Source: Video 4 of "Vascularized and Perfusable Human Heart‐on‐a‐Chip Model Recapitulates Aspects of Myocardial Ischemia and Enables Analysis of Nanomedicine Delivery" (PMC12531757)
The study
The authors grow human iPSC-derived cardiomyocytes, cardiac fibroblasts and cardiac microvascular endothelial cells together in a fibrin gel inside a microfluidic chip. They infuse the vasoconstrictors angiotensin II and phenylephrine (AngII/PE) to model myocardial ischemia, and test liposomes carrying the peptide Alamandine.

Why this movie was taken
To record spontaneous calcium transients in the same type of chip over a week. Only the cardiomyocytes carry the calcium indicator GCaMP6f (green, brighter when calcium rises); the other cells are not labelled in this channel. Four panels: Day 0 (baseline, top left), Day 1 (top right), Day 4 (bottom left), Day 7 (bottom right). The condition is probably AngII/PE without liposomes (Video 4); the healthy chip (Video 3) and AngII/PE plus liposomes at 500 µg/mL (Video 5) have the same layout. Widefield fluorescence at 37 °C. The printed clock runs from 00:00 to 00:29, read as seconds. Scale bar 300 µm.

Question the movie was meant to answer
What are the spontaneous calcium transients like on each day, in rate, size and regularity, and do they differ between days?

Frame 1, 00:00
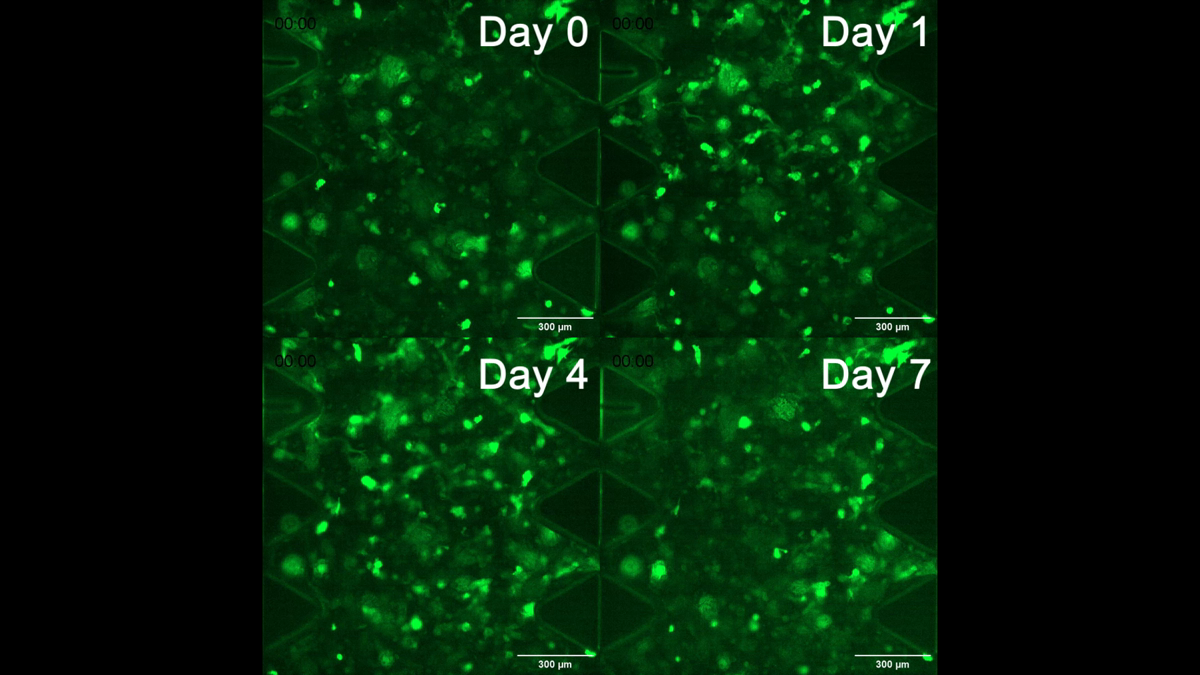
Human cardiomyocytes share a fibrin gel here with cardiac fibroblasts and microvascular endothelial cells, held between the chip's triangular posts, but only the cardiomyocytes report, through GCaMP6f. In a beating cardiomyocyte, depolarization opens L-type channels, the entering calcium triggers ryanodine receptors to release more from the sarcoplasmic reticulum, and SERCA and the sodium-calcium exchanger then clear it. Gap junctions can pass the excitation on, so well-connected cells flash together while isolated ones keep their own rhythm. The recording asks how this cycle changes over a week, probably under AngII/PE, which acts through Gq-coupled receptors on cardiomyocytes as well as constricting vessels; the file does not confirm the condition.

The cardiomyocytes sit as scattered single cells, rounded or elongated, and as a few larger clumps rather than a continuous muscle sheet, so any synchrony will depend on contacts across the gel. Recurring landmarks, such as the bright group near the upper right post, show that the same tissue was revisited. More cells are bright on Days 1 and 4 than on Days 0 and 7, but one frame cannot separate a transient caught near its peak from high resting calcium, indicator level or focus. Rate and regularity must come from later frames.

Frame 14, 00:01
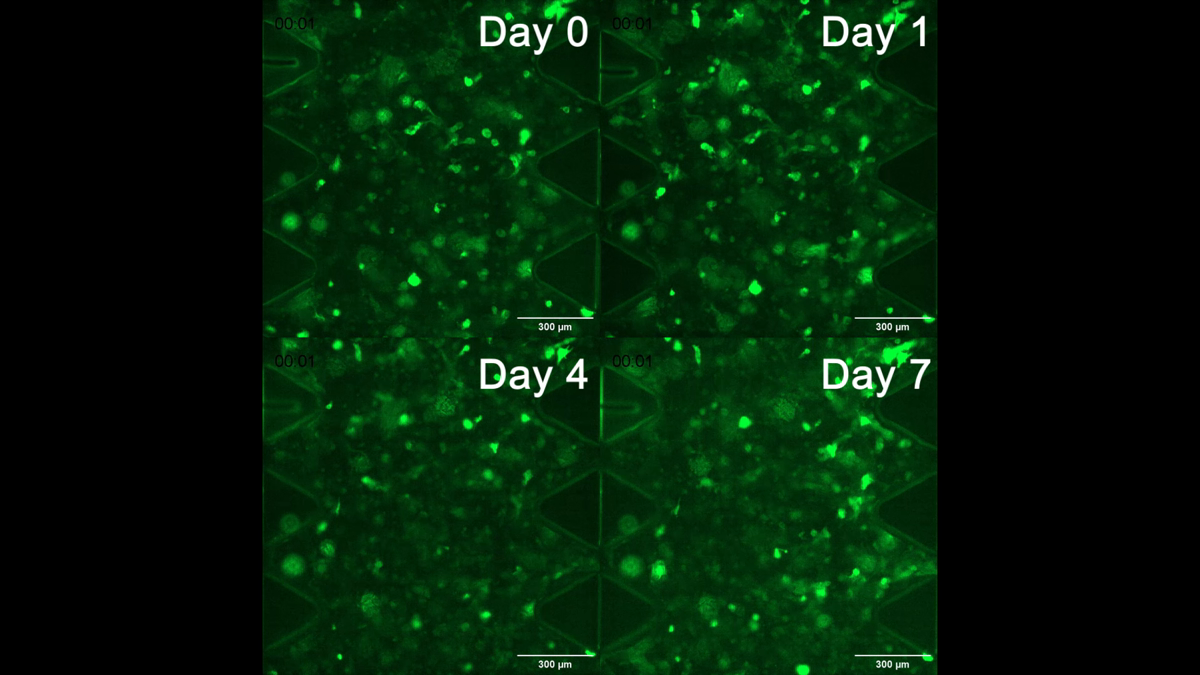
On Day 4 the cardiomyocytes are clearing calcium together: many bright cells across the gel fade, so they were in a shared high, probably one transient coupled through cell contacts. The Day 4 recording jumps twice, near 0.8 and 1.0 s, losing roughly a second, so the true fade lasts nearer two seconds than one. SERCA and the sodium-calcium exchanger would drive this fall, and its slow pace fits immature iPSC-derived cells; GCaMP6f releases calcium with a half-time of about 60 ms at 37 °C (PMC5138832), too fast to set it. This settles part of the earlier doubt: much of Day 4's initial brightness was a transient, not high resting calcium. Coupling is incomplete, since a few rounded, textured clumps brighten while their neighbours relax.

On Day 0, the group beside the lower right post dims while cells near the middle right post light up, followed by elongated cells further toward the centre. That order suggests excitation spreading through a separate network. Day 1 dims more partially as its lower right group rises, and on Day 7 a group below the upper right post switches on. Cells that stay bright throughout may hold raised calcium or simply more indicator. Rates still need repeat beats.

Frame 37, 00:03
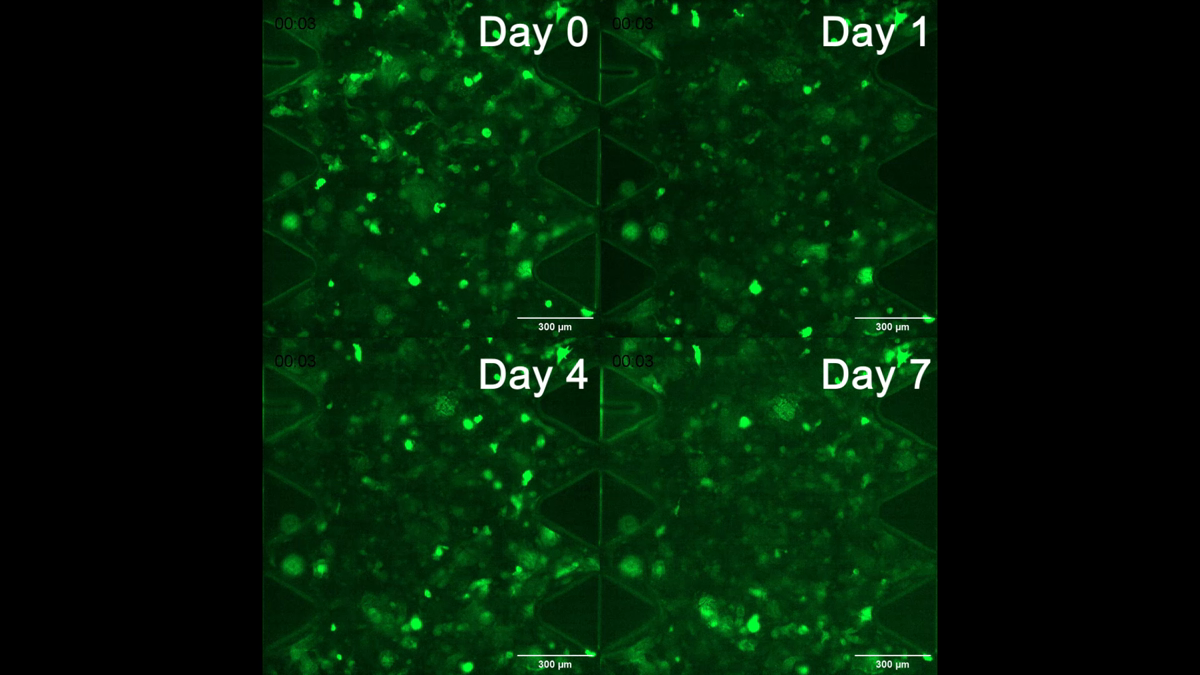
Cardiomyocytes are now firing in local patches, one after another, rather than as one tissue. On Day 0, cells below the upper left post switch on first, then cells toward the centre, while the earlier elongated group fades. The cluster beside the lower right post then lights again, at about 3.4 s; it was already active when recording began, so its interval is longer than that.

On Day 7 the right-hand groups clear calcium as a lower textured clump fires, followed within about half a second by cells toward the lower right post, some 600 µm away. In confluent iPSC-cardiomyocyte sheets, conduction runs at roughly 9 to 56 cm/s (PMC7844414, PMC9239678), so this delay suggests sparse, high-resistance contacts or separate pacemakers.

Day 4 cells reach a low and then refire in steps, lower cells before those between the right posts, which weakens my earlier reading of one shared transient. Day 1 mostly relaxes, though a rounded clump near the lower left post switches on. One incomplete interval cannot yet rank the days by rate or regularity.

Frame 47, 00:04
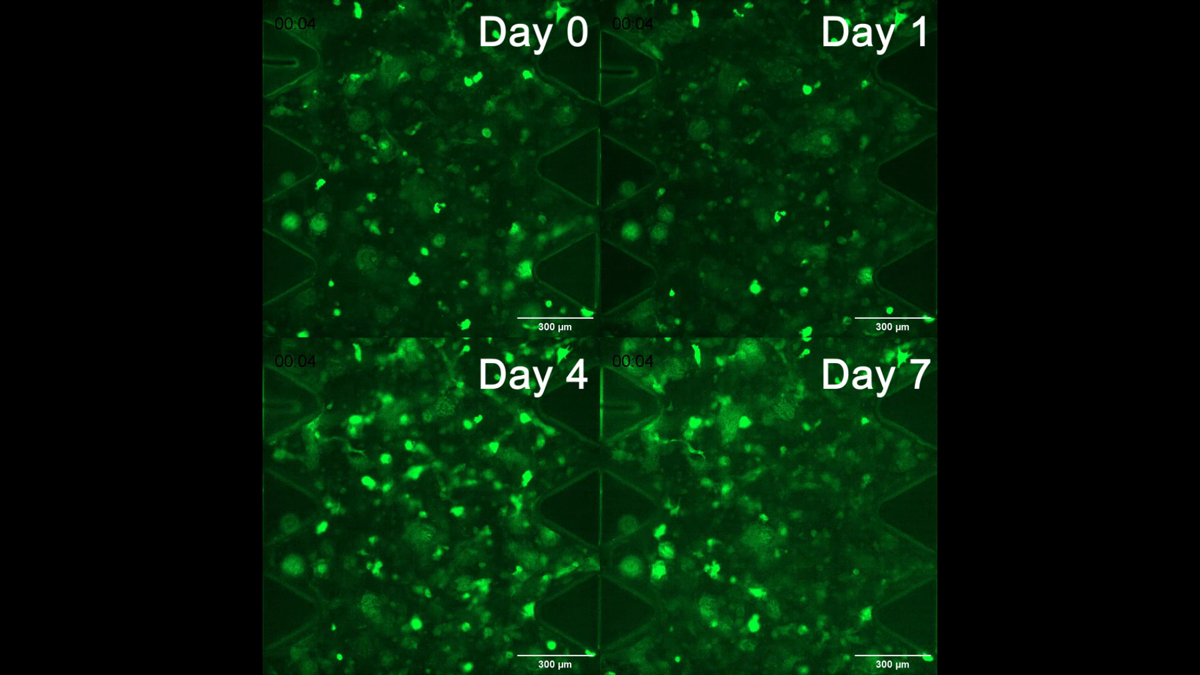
Cardiomyocytes on Days 4 and 7 are now recruiting one another across the gel. On Day 7 a few cells above the lower textured clump fire first, near 3.6 s, then those beside the left posts, and by about 4.6 s the upper left group, including a thin branched cell. That is roughly 800 µm in about a second, again slow enough to suggest relay through sparse contacts, although separate pacemakers firing in sequence could look the same. The clump itself fired some two seconds before this wave and is already clearing calcium, so it is not an obvious trigger.

On Day 4, cells near the right posts fire first and stay high as the centre and left join about a second later, so most of the field is active together. My shared-transient reading therefore recovers in part: the event is shared, but staggered. Day 4's two broad highs lie some 5 to 6 s apart once the second lost from its recording is allowed for.

The upper network on Day 0 relaxes as rounded clumps toward the lower left switch on. Day 1 cells remain mostly quiet, with only isolated cells and clumps firing, which fits weak recruitment or simply the gap between beats.

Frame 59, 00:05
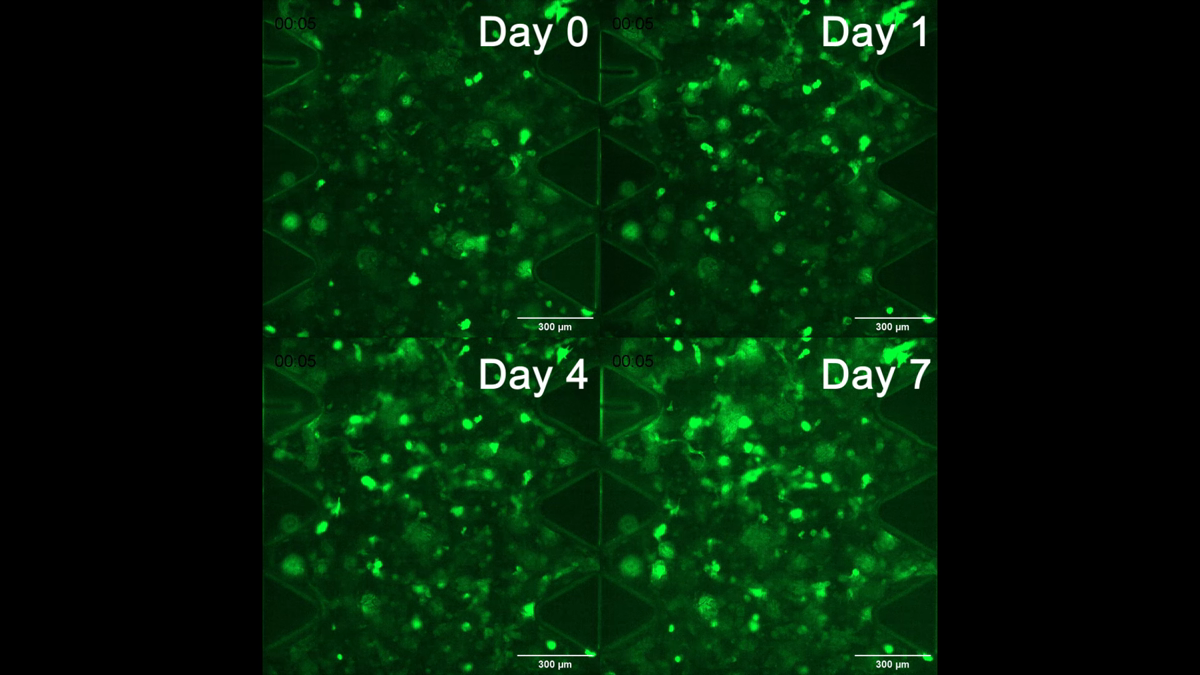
On Day 7, cardiomyocytes continue the relay from the upper left group into the centre, then to the cells along the middle and lower right posts, near 5.8 s. Roughly a millimetre takes about a second, and the left-hand cells are still high when the right joins. This ordered sequence favours conduction through sparse contacts, though chance timing of separate pacemakers remains possible. The lower textured clump brightens again near the end, about 4 s after its last firing and with its immediate neighbours quiet, which points to its own pacemaking.

Day 1 was in a gap between beats: the upper right group fires, then cells by the middle right post, then the centre and left, all within about 0.6 s. This corrects my suggestion of weak recruitment.

Day 0 cells beside the middle right post refire about 4.6 s after their first flash, while a lower central cluster joins as a separate patch. Day 4 cells gradually clear calcium. Beat-to-beat regularity remains unresolved.

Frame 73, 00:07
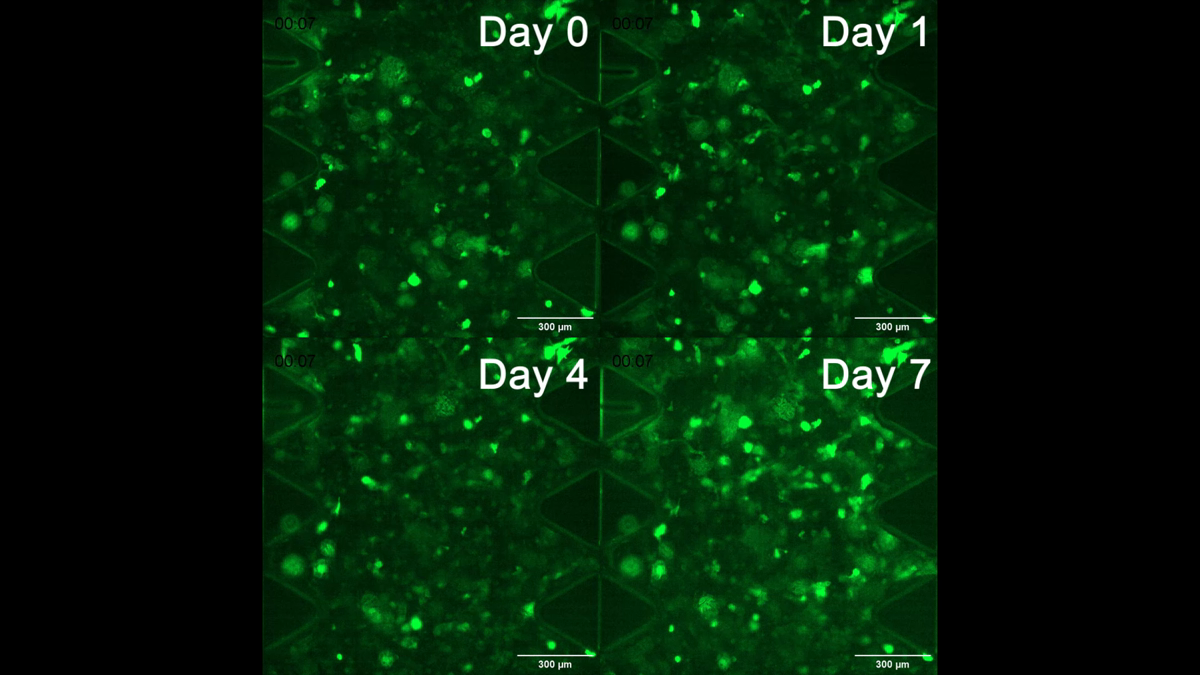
Day 1 cardiomyocytes pass activity from the upper gel to the lower. While the centre and left are still high, the group beside the lower right post fires, about 5.4 s after its last turn. The lower central cluster and rounded clumps further left then appear active, with the upper cells already low, but the Day 1 recording jumps forward by roughly 1.5 s just after 7 s, so how that handover ran, and its lag, cannot be read.

On Day 0, the right-hand cells relax as a textured clump below the upper left post fires, followed by cells along the left posts. That region last fired about 4.6 s ago, matching the return interval near the middle right post, so the patches may have similar periods but different phases.

Day 4 cells keep clearing calcium, yet rounded cells near the lower left post and lower clumps fire. On Day 7, the right stays high as the left declines, and the group below the upper right post joins it. An upper textured clump has now fired at about 3 s spacing on both Day 4 and Day 7, while its neighbours fired once, so it is probably self-paced.

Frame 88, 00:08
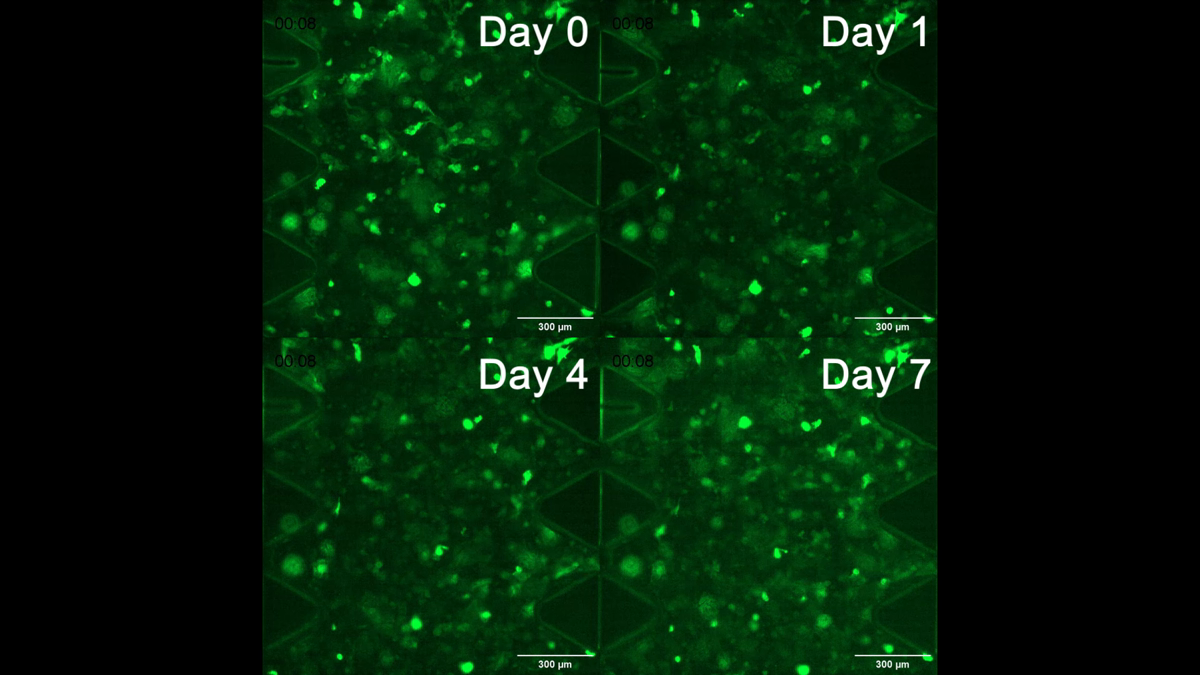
On Day 0, the cardiomyocytes repeat their earlier firing order: the group below the upper left post leads, then elongated, branched cells toward the centre, and finally the cluster beside the lower right post with the cells to its right. The centre again follows the upper left within about 0.4 s, as coupled neighbours would. The lower right cluster, however, trails by 1.6 s instead of 1.0 s, so it may be a slow follower or a separate pacemaker of similar period. It returns about 5 s after its previous flash.

Day 4 cells near the right posts, especially above the lower one, also begin refiring while most others remain low. They led the previous beat about 5 s ago, so the same region may be initiating again.

Day 1 and Day 7 cells mainly clear calcium, their shared events ending; a rounded cell right of centre on Day 1 and isolated lower cells on Day 7 fire out of step, so coupling remains incomplete.

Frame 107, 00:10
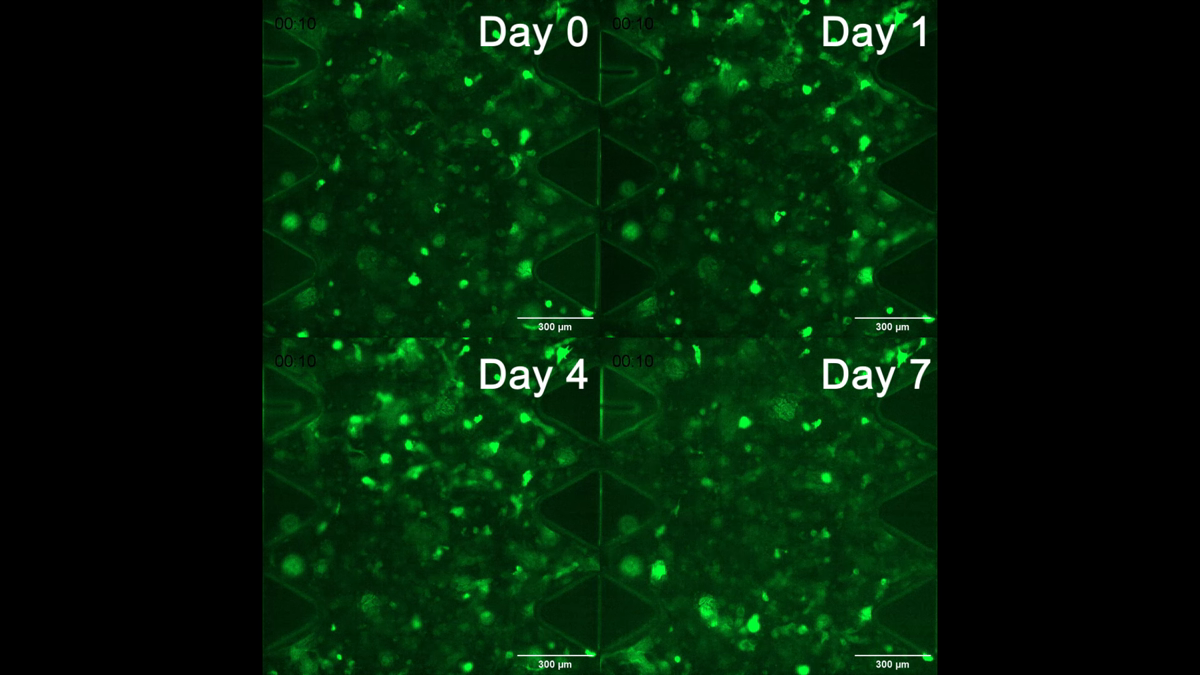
On Day 4, the cardiomyocytes repeat their staggered beat: cells along the right posts fire first, then the upper centre about a second later, then the upper left and the cells below it, while the first cells stay high. The same side leads again a little over 5 s after its last beat, which strengthens the case for a pacemaker region there. The upper centre keeps its one-second lag, but the upper left now trails by nearly 2 s instead of one, so only the first step looks like fixed conduction.

On Day 7, most cells clear calcium as cells beside the lower textured clump fire, about 7 s after their last turn, and others toward the lower right post follow a second later. The clump itself fires after its neighbours this time, about 4 s after its own last firing, so it does not lead them. Day 1 restarts from its upper cells before those by the right posts, roughly 6 s on allowing for the lost stretch. On Day 0, the upper left relaxes while cells near the middle right post fire a third time, 4.6 s on.

Intervals so far run from about 4.6 s on Day 0 to about 7 s in Day 7's lower gel, roughly 9 to 13 beats per minute, and each day holds more than one rhythm.

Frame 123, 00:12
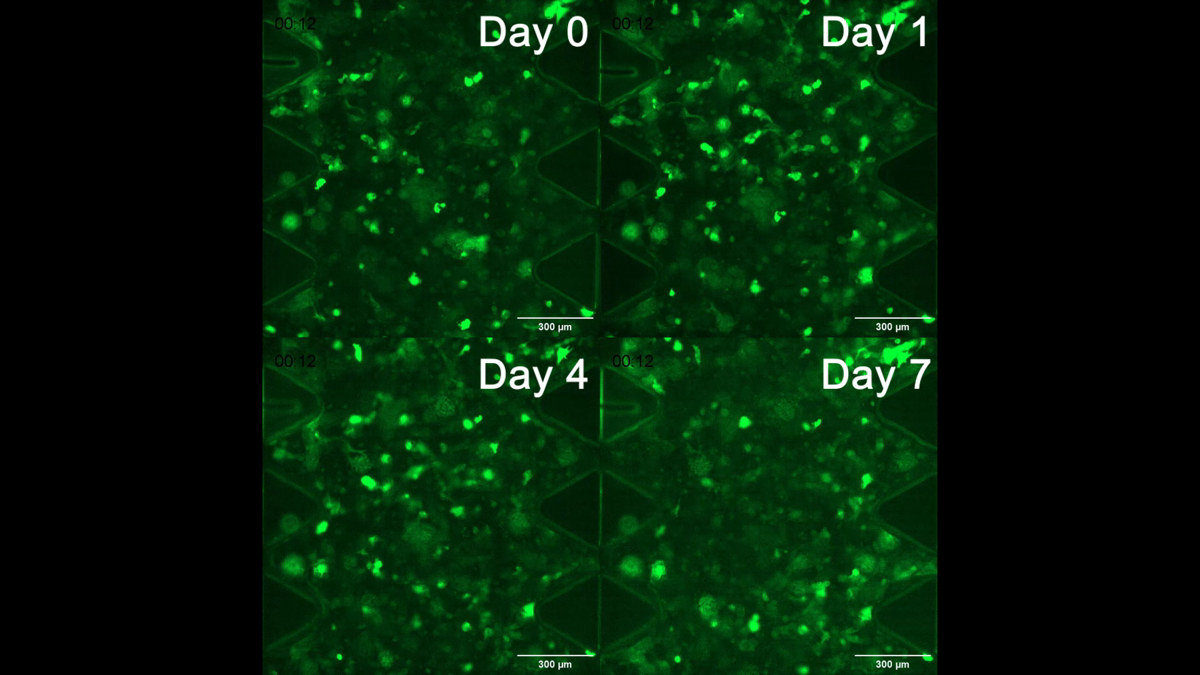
Day 1 cardiomyocytes repeat the path of their previous shared beat. With the upper right and right-post cells already high, the centre follows, then the left side, including a thin branched cell, until most of the upper and middle gel is active. The centre and left return after about 7 s, allowing for the lost stretch, and now trail the upper right by 1.2 s instead of 0.6 s. The order repeats, but the lengthening lag fits a loosely coupled left side as well as a slow relay.

Day 7 cells do not repeat theirs. The lower clump clears calcium while the centre and most of the left stay quiet, then cells beside the middle and lower right posts fire, nearly 3 s after the lower cells. Last time the left-hand wave set off about a second after those cells. The relay may have failed there, perhaps because cells were refractory, or several pacemakers drifted apart, so my case for ordered conduction on Day 7 weakens.

On Day 0, the right relaxes as a lower central patch fires, then the upper left group, about 5 s after its last flash. Day 4's beat reaches cells by the lower posts while the upper cells begin clearing calcium.

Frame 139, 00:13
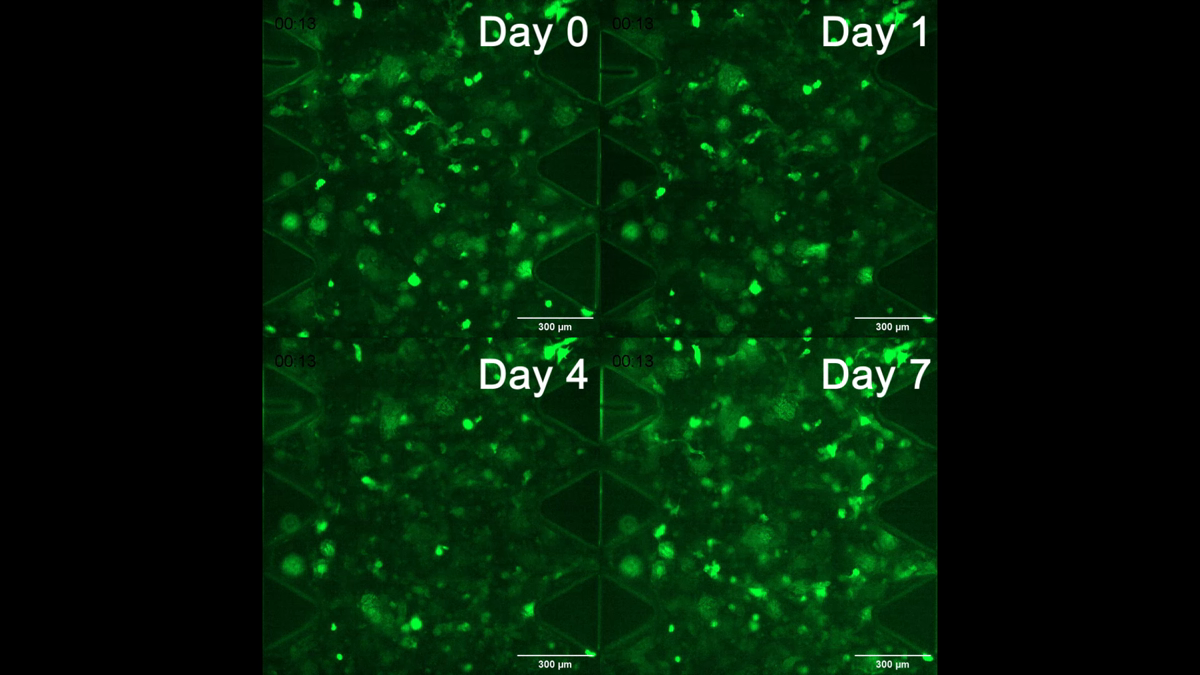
Day 7 cardiomyocytes now recruit the left side after all. Cells below the upper right post join those already high by the right posts, then cells above the lower textured clump fire, then those beside the left posts, and the upper left group with its thin branched cell last. From the lower gel onward this is the route of the previous left-hand beat, with nearly the same delays, about 0.8 s from the lower centre to the upper left. My suggestion of failed relay was therefore premature. What changed is the right, which fires before the left this time and fired after it last time. The upper left group last fired about 9 s ago, while the right-hand cells waited roughly 6.5 s, so the two sides look like separate rhythms, though few beats support this.

Day 0 cells repeat their path from upper left to centre to the cluster beside the lower right post, again about 5 s on, which strengthens the case for a stable sequence. On Day 1, the lower central cluster again follows as the upper cells clear calcium. Day 4 cells mostly relax while clumps in the lower gel fire late, as they did after the previous beat.

